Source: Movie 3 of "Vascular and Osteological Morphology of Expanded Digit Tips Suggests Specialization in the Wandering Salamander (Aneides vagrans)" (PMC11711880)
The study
The authors describe the anatomy of the square-shaped toe tips of this tree-climbing salamander from histological sections, and film the toes of live, wild-caught animals standing, clinging and stepping. Related Aneides species have large blood sinuses in the toe tips.

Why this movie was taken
It is part of the live-animal observations. One hind-foot toe tip is seen from below through a clear acrylic platform, with a macro lens (about 1.4x) in ordinary colour light. No stain or label is used; red is blood seen through translucent skin. In the trials the platform was horizontal or vertical, and recording went on until a step took the toe out of view ("toe off"). The individual, digit and platform angle are not stated for this clip. Single panel, no scale bar or clock. Trials were recorded in real time, with 30 frames counted as 1 s; this file's playback speed is not stated.

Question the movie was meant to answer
What does the ventral skin of the toe tip look like, and does its surface change when the toe moves?

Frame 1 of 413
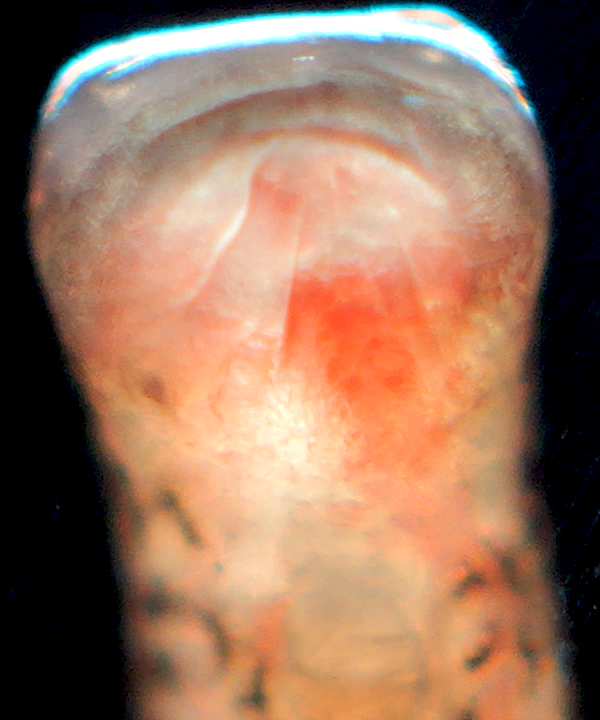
This is the tip of a hind toe of a living wandering salamander, a climber that must grip bark and then release it at each step. Thin, moist, glandular skin covers the terminal phalanx, whose expanded end probably produces the pale, curved structure beneath the broad, square distal margin. Flexor tendons bend the tip from the underside, while blood enters from the digital vessels and leaves by veins. In related Aneides, large sinuses in the toe tip can hold much of that blood. Because a sinus is soft, its filling should depend on arterial inflow, venous drainage and the pressure of bone, tendon and substrate. The film therefore tests whether the ventral skin and the blood beneath it change as the toe is loaded, moved and lifted.

At this moment the tip is perfused, but unevenly. Blood is densest in a patch on one side of the midline, with a straight inner border that suggests a septum, tendon or bone edge confining it. The opposite side is only pink, and the distal zone is paler still, either because tissue there is compressed or because it holds less blood. Branched dark melanophores lie mainly farther toward the foot, leaving the tip translucent. One frame cannot show flow, or how firmly the toe is pressed.

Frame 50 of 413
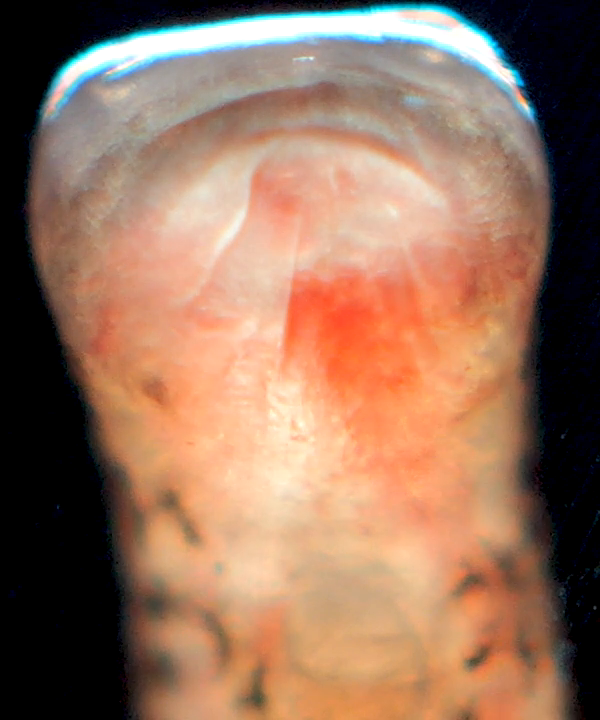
The toe holds its grip while blood streams through it in a loop. Outline, distal margin and melanophores stay in place, so the tip has not stepped. Streaks of blood run from the foot toward the tip along two tracts, one on each side of the midline, at roughly a third of a toe width per second if 30 frames are 1 s. These tracts probably carry the arterial inflow. Other streaks run back toward the foot along both lateral edges, as venous return would. The streaks creep several times more slowly where the main pool meets its tract, as expected when blood enters a wide, sinus-like space.

The redness also shifts. On the paler side the diffuse flush thins, small pools near the lateral edge and midline fade and return, and the main pool's foot-side end pales modestly. Uneven packing of blood cells in these streams could do this without any change in load, although small changes in flexor tension remain possible. Flow in the tract opposite the pool surges once near frame 22, too little to show a rhythm. The pool's straight inner border stays fixed, which a septum, a tendon edge or a fold pressed against the acrylic could explain.

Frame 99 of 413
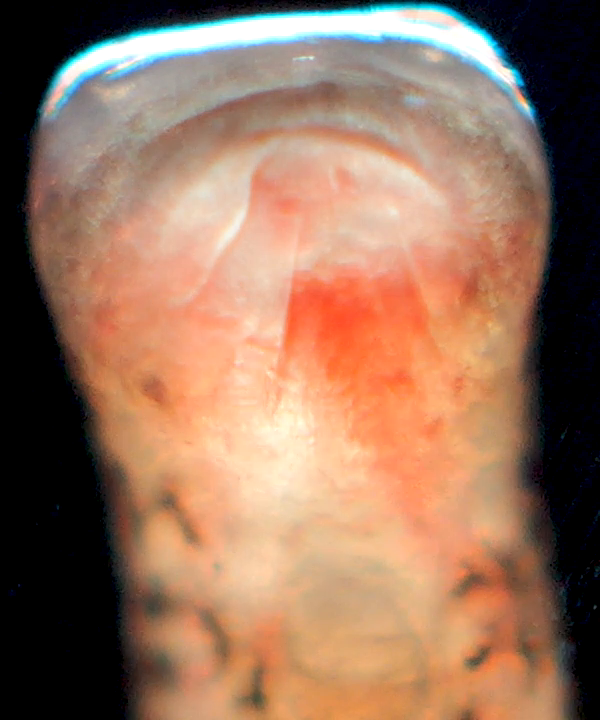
The toe keeps its grip and its blood keeps circulating: streaks still run toward the tip along the paired tracts and toward the foot along both edges. The tip's outline, the pale arc of probable bone and the melanophores hold position, so a step is an unlikely cause of any change in blood. Inflow in the tract opposite the main pool surges twice, near frames 61 and 93, a little over a second apart, which could be heartbeats.

The main pool stays full, but blood just lateral to it thins, exposing a straight outer edge opposite the inner one. The inner edge can also be followed farther toward the foot. Two firm edges suggest that the pool lies in a compartment between bands of tendon or connective tissue, although skin folds pressed against the acrylic could look similar. The blush over the distal phalanx spreads slightly, so this shallow tissue is not being emptied. The patch near the opposite edge fades, returns and ends more diffuse. It lies beside the fast footward stream there, so its flicker may be uneven blood passing through rather than filling and draining.

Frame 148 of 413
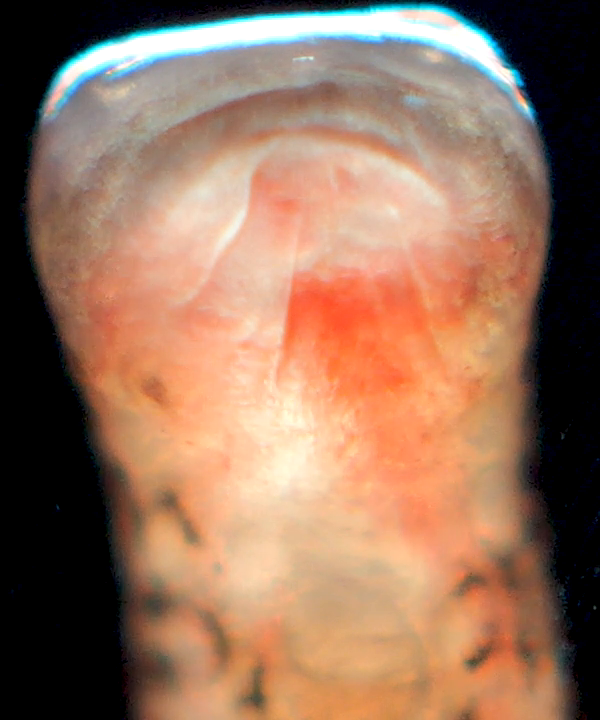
The toe stays planted while the same circulation continues around and through a main pool that pales only slightly. The pool's distal part stays densely red against the straight inner edge. The tract leading to it from the foot fades, returns as a broad flush and then pales again. Because its streaks keep moving toward the tip, this tract feeds the pool rather than draining it, and the flush is probably a denser stretch of blood passing along it. Near the opposite edge of the toe, a small patch also disappears and reappears more than once. Blood lateral to the main pool has partly refilled, so the thinning noted earlier was temporary. The line along that side persists, which favours a fixed anatomical boundary.

A further inflow surge, near frame 126 in the tract opposite the pool, follows those near 22, 61 and 93. Spacing of about 1.1 to 1.3 s, or about 50 per minute, fits a heartbeat, although the pool-side tract shows no clear rhythm. Slight changes in tendon tension or contact pressure could still contribute to the slower fluctuations.

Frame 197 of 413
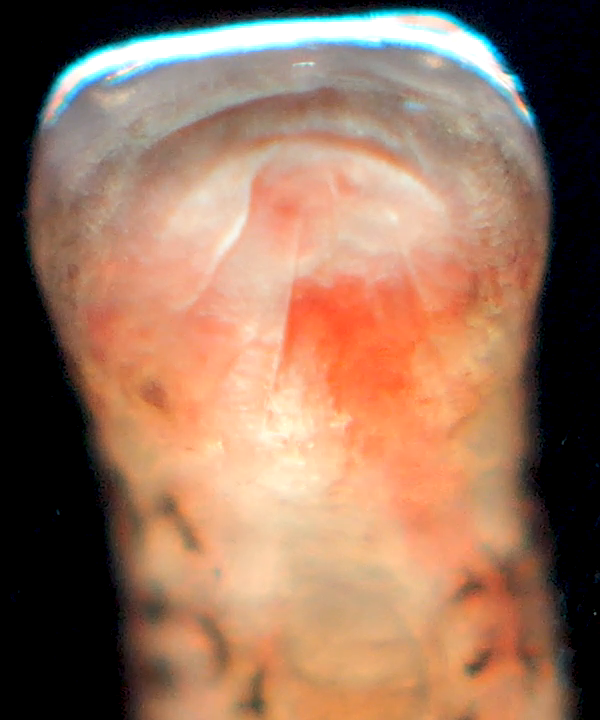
The toe keeps its grip, but the free rim of its pad begins to tremble. From about frame 161 the distal margin, arc and furrow swing along the toe's axis at about seven cycles per second, by up to about 1% of the toe width. They also settle slightly footward near frames 174 and 196. The skin inside the arc and the melanophores on the main-pool side hardly move, so this is not camera shake. Contact skin is probably stuck to the acrylic while muscle tremor, or vibration of the animal, works the looser rim around it.

Blood keeps streaming tipward in both tracts and footward along the edges. The blush over the distal phalanx strengthens early in the interval and spreads around the midline; slightly lower pressure on these shallow vessels or greater inflow could explain that. The main pool remains full against its inner edge, but its distal border becomes scalloped and its blood reaches farther toward the foot as a mottled tract, so it perhaps consists of connected sinus spaces or vessels. The tract's foot-side end and the patch near the opposite edge both fade and return. No toe-off has begun.

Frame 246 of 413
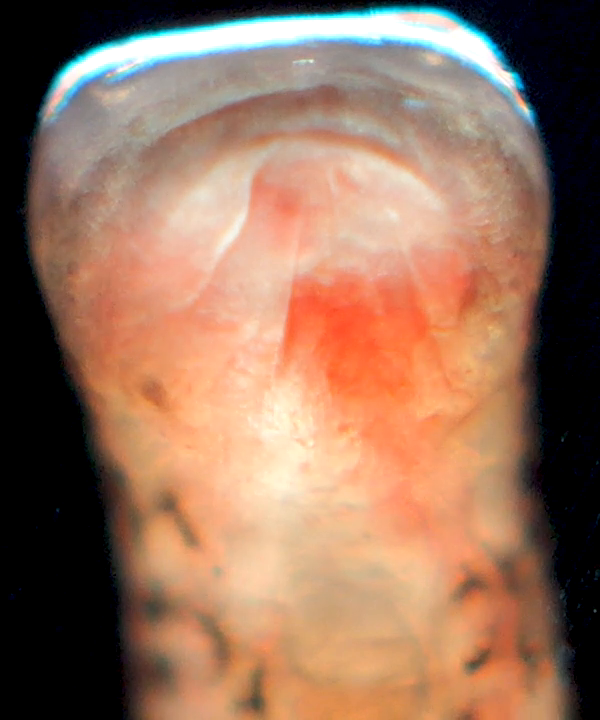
The planted toe keeps a full central pool while the tremor of its distal rim continues and weakens toward the end of the interval. The margin stays set very slightly footward of where it began, but the melanophores on the pool side and the skin inside the arc hold position, so contact is kept and there is no toe-off. A small steady pull on a tip whose skin is still stuck could leave it like this.

Blood still enters through both tracts and leaves along both edges. Just lateral to the pool, blood ends denser and more sharply bounded. The line between the two areas remains and can be followed farther toward the foot, as if a thin septum or tendon edge separates neighbouring blood spaces. Both sides hold blood, so it may only partly divide connected sinuses. The patch near the opposite toe edge empties, refills and empties again, too irregularly to count as heartbeats, although inflow nearby surges again near frame 228. The tract toward the foot also fluctuates. Over the distal phalanx, blood gathers toward a small focus by the midline that grows redder while its surroundings contract slightly.

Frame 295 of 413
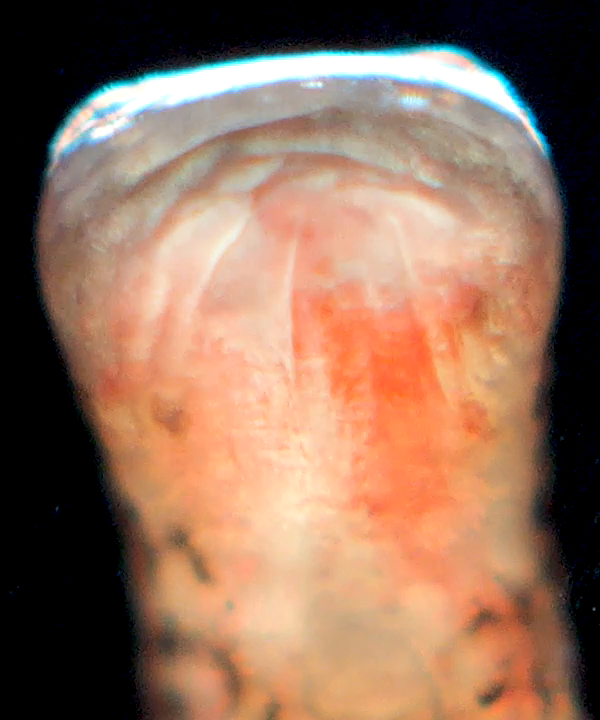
The toe has broken its long still hold. For most of this interval only the blood fluctuates, with streams still running tipward in the tracts; then, within about nine frames, the tip slides footward while marks on the platform stay put. Muscle pull on the digit, or a shift in body load, is probably beginning a step, but the toe is still in view.

The tissue does not move as one piece. The distal margin and foot-side melanophores travel farther than the skin and blood between them, with the margin moving about twice as far as the phalanx blush and four times as far as the pool's inner edge. The tip therefore shortens and its ventral skin buckles into long folds, mainly opposite the main pool. Friction or adhesion may be holding that skin back. The pale arc wrinkles and splits too, so it is at least partly a soft-tissue fold or contact edge, not simply bone as I suggested.

The pool pales markedly as the pull begins, most strongly along its inner edge, and lengthens toward the foot. Shear probably squeezes blood out of it into connected spaces, though altered inflow or stretched overlying tissue could contribute.

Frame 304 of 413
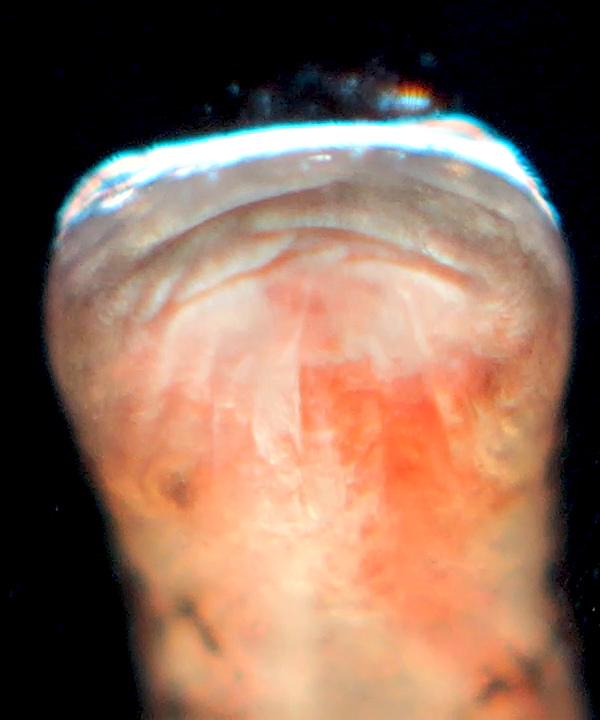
The ventral skin now appears to have let go of its lag and slides footward with the rest of the toe. Margin, creases, main pool and melanophores all travel about the same distance at a fairly steady pace, slowing slightly at the end. That fits a stick-then-slip sequence: friction or adhesion first held the skin while the digit sheared it, then the grip yielded. Specks the margin has just uncovered stay on the platform, perhaps mucus or moisture, confirming real sliding. The tip stays in focus, so lifting is not evident.

The long folds opposite the main pool flatten, as expected if that skin is relaxing, while the distal crease joins into a continuous transverse furrow. This furrow probably marks where the stiffer distal pad hinges against softer skin, perhaps as the tip flexes.

The main pool keeps its inner edge, but its tract toward the foot becomes more diffuse and small lateral patches fade. Changed compression could explain this, though similar fluctuations occurred at rest.

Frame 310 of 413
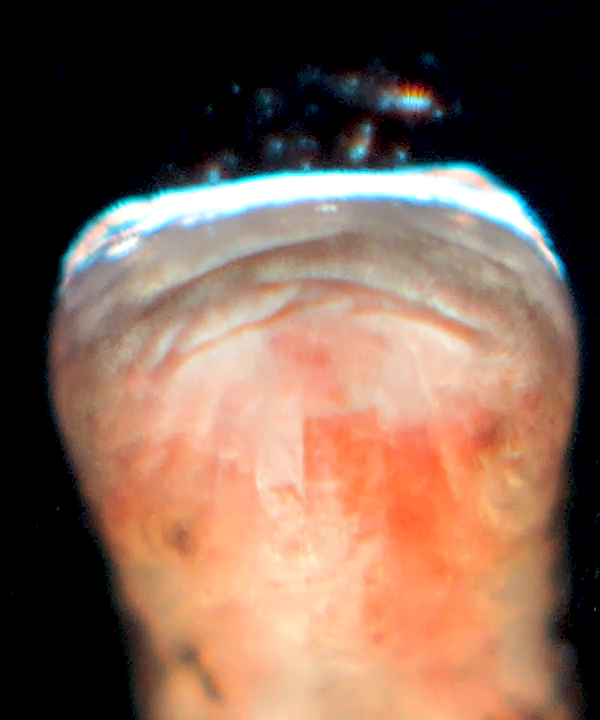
The toe keeps sliding footward, now gathering speed: the slight slowing noted before was brief, and its pace roughly doubles over these six frames. The margin, furrow, pool and melanophores all travel nearly the same distance, while the toe's width and fold pattern hold. The tip is therefore being drawn along almost as one piece, with no fresh shear stored in the skin. That supports the idea that its grip has already yielded. The leg's pull or a body-load shift probably meets less resistance now, perhaps because only a thin mucus film separates skin from acrylic.

The retreating margin uncovers more stationary droplets, consistent with a film of mucus or water, though its source cannot be told. The furrow does not deepen, so there is no sign of further flexion at that proposed hinge. The main pool keeps its inner edge and stays at the paler level it reached when the pull began. Steady sliding therefore neither drains it further nor lets it refill; the paling belongs to the shear at the start. The skin stays in focus, leaving lift-off still undemonstrated.

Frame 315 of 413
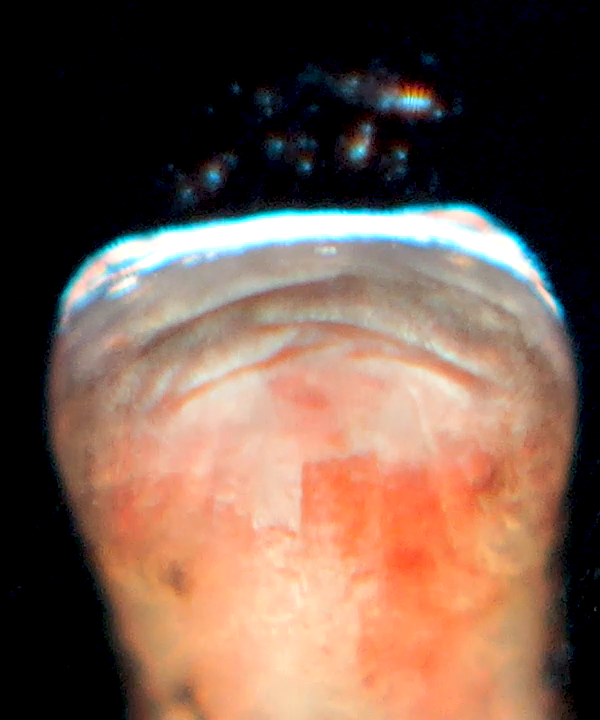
The toe is now in steady slip: having sped up, it holds a nearly constant pace footward instead of accelerating further. The margin, transverse furrow, phalanx blush and pool all shift by nearly equal amounts, and the toe keeps its width and folds. A steady pull against fairly constant sliding resistance would do this, as expected if a wet film still lubricates the skin. More droplets emerge behind the margin and stay on the platform. The furrow neither opens nor deepens, so the distal pad moves with the softer skin behind it, with no sign of peeling.

The main pool stays pale compared with the planted toe, behind its straight inner edge. A denser focus within it and the small blush over the phalanx become slightly more distinct, perhaps from local filling or altered pressure, but both changes are modest. The distal skin remains sharp, while the melanophores nearer the foot soften slightly. That part may be starting to rise from the platform, but motion or compression could blur them too, so toe-off remains unproven.

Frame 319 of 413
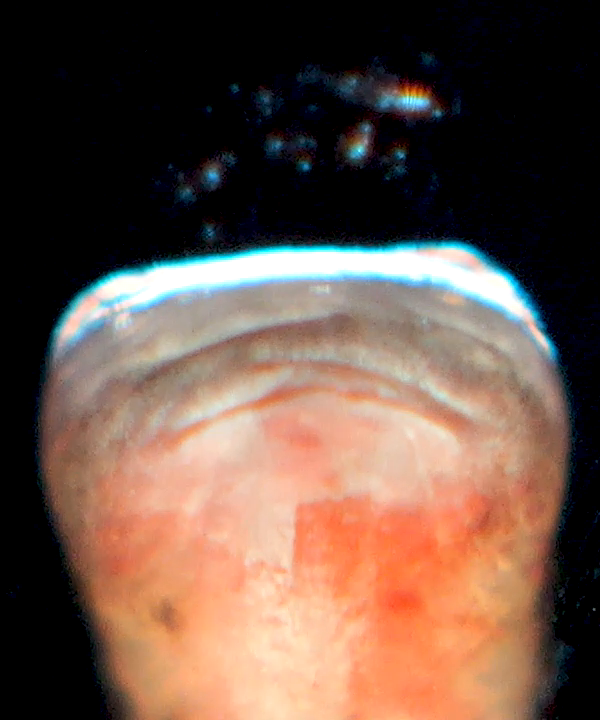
The leg keeps drawing the toe footward in steady slip, neither braking nor accelerating, so the balance between pull and sliding resistance is probably little changed. The margin, furrow, pool and melanophores make nearly the same shift at each step, with a small sideways drift away from the main-pool side. The blood and skin behind the furrow gain very slightly on the margin, so the pad may be stretching a little as it trails, but the difference is close to what I can resolve. Another droplet appears behind the margin and stays put, as a thin wet film would leave.

The clearest change in the skin is at the pale arc, where two reddish crease segments nearly join across the midline. Continued shear or slight flexion could close that gap. The main pool holds its paler level against its inner edge, while the phalanx blush becomes more diffuse, so its earlier sharpening was brief. Foot-side skin softens a little further, but the sharp distal skin still gives no evidence of toe-off.

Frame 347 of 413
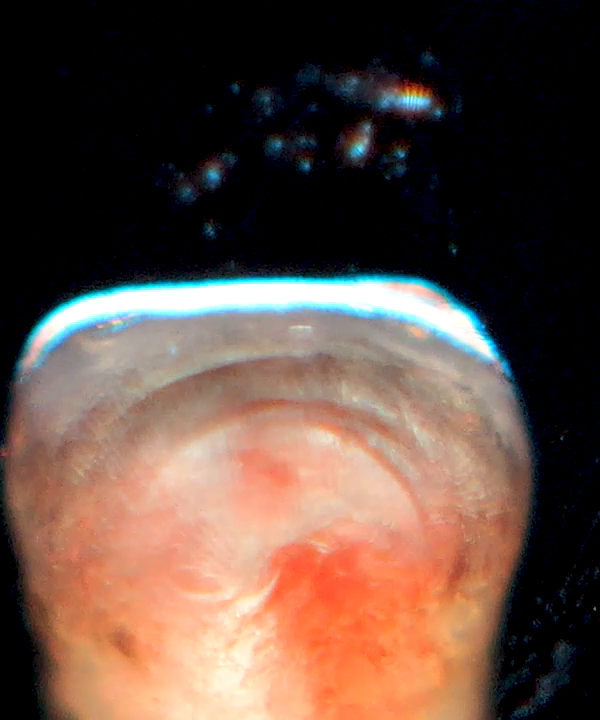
The footward slip stops at about frame 325, after carrying the margin about half a toe width since it began, so sliding was not the start of toe-off. The margin springs back very slightly by frame 331 and then the toe holds still. The skin has probably regained enough grip to balance the pull. Between frames 338 and 342 the tip shifts back distally and away from the main-pool side, before the margin partly retreats again. The margin and foot-side melanophores move more than the blood and skin between them, as if that skin is stuck again. A change in flexor tension or a roll of the foot could do this.

The ventral skin reshapes with that movement. Two continuous reddish creases sharpen during the pause; the foot-side one then opens and only partly re-forms. Curved folds appear at the midline, as twisting shear would produce. The pool's straight inner edge bends into an oblique curve, so it was probably a deformable fold or contact edge, not the rigid wall I suggested.

Blood returns as the pull stops. The pool reddens during the pause and again as the tip moves back, reaching its planted level near frame 344, and the phalanx blush deepens. Easing shear would let compressed sinuses refill. Lift-off remains undemonstrated.

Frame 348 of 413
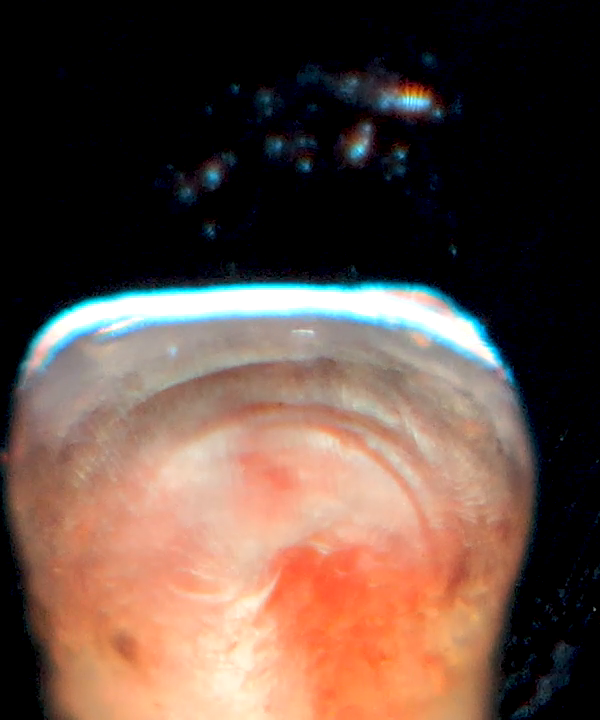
The toe tip starts a small new footward slide, continuing the partial retreat of the margin, while droplets on the platform stay put. The margin moves farthest; the furrow, phalanx blush and main pool follow by roughly half as much, so the distal pad shortens slightly. The whole tip also drifts a little toward the main-pool side, partly undoing the earlier sideways shift. A pull or slight flexion of the distal pad, with friction holding back the skin behind it, could do this. One frame step cannot show whether the shortening lasts, and the margin's bright rim limits how precisely I can place its edge.

A bright speck seen through the distal pad stays fixed as the skin passes over it, probably a droplet or bubble trapped against the acrylic. That suits a wet, sliding contact. The paired creases and midline folds travel with the skin without reopening. The main pool pales very slightly with the new pull, as it did when the first slide began, while the blush shows no clear change. The distal skin remains sharp, so there is still no evidence of lift-off.

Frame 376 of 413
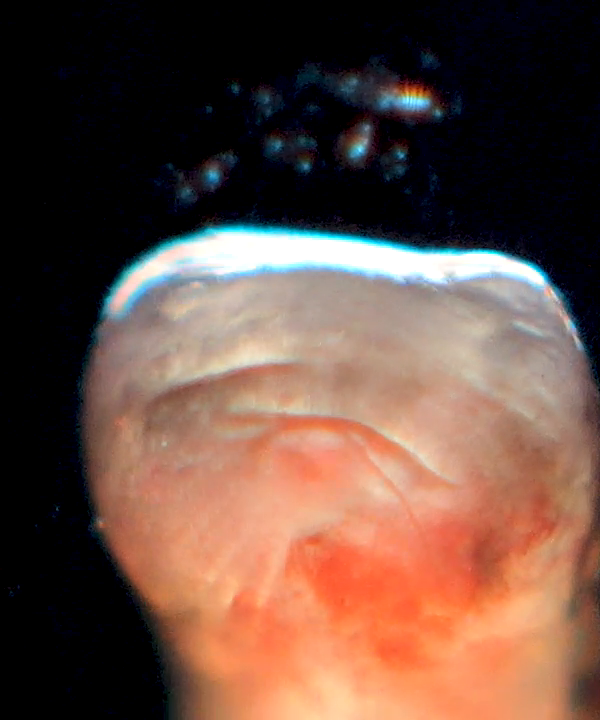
The toe is first pulled footward again, then probably starts to unload, from the foot side first. The margin slides until about frame 363 while the tip drifts toward the main-pool side. The pool pales by a quarter or more on my redness measure and its inner edge straightens again, as in the first slide. Pull and paling therefore go together twice. Then, mostly after frame 371, the margin swings quickly distally and tilts. The creases follow much less, so the distal pad between margin and furrow roughly doubles in visible length, as if extending or tipping into view. Foot-side skin blurs strongly and its melanophores are lost while the creases stay sharp, the best evidence yet that this part is rising as the foot rolls onto the tip. Complete toe-off has not occurred.

Blood returns with that swing. The pool reddens again, the pale skin inside the arc flushes, and red tissue appears across the formerly pale midline, while the pool shortens and loses its straight edge. Relief of pressure would let blood refill flattened vessels, though tilt could also change what is seen. Much of the pallor I linked to bone was therefore probably compression. New folds fanning from the pool's inner edge suggest twisting of soft skin.

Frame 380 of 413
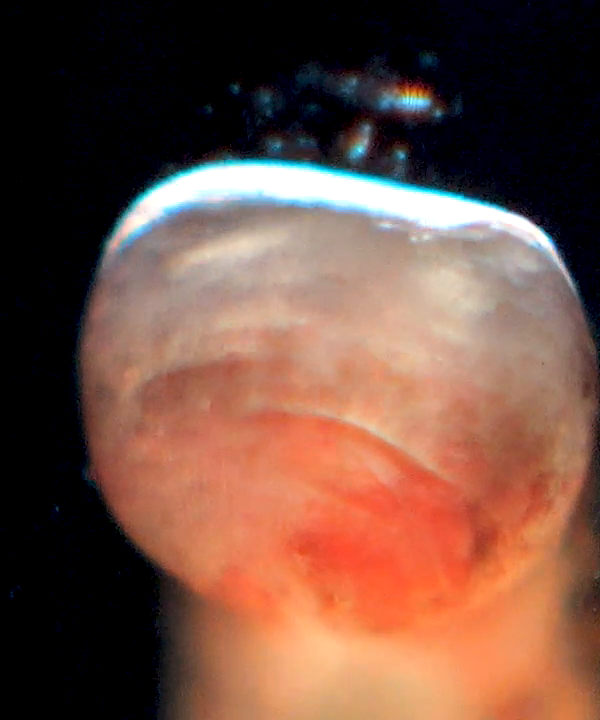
The toe is unloading faster: the foot is probably still rolling onto the tip, and soft tissue is springing back as pressure comes off. The distal margin swings distally with a larger shift each frame, while the creases barely follow, so the visible pad between margin and furrow lengthens by about half again. The toe shaft drops further out of focus behind a rounded, sharper border, as expected if it rises while the tip turns end-on to us.

The skin unfolds as it goes. The furrow fades to a soft band, and the fan of folds and the thin line running to the pool disappear, so the furrow was probably a fold made by loading rather than the fixed hinge I proposed. An oblique crease nearer the foot still remains.

Blood now spreads from the pool to the foot-side crease, joining the phalanx blush into one broad flush. Decompressed sinuses refilling would do this, and swelling might help round and peel the pad, though tilt also changes the view. The tip remains in view; complete toe-off has not happened.

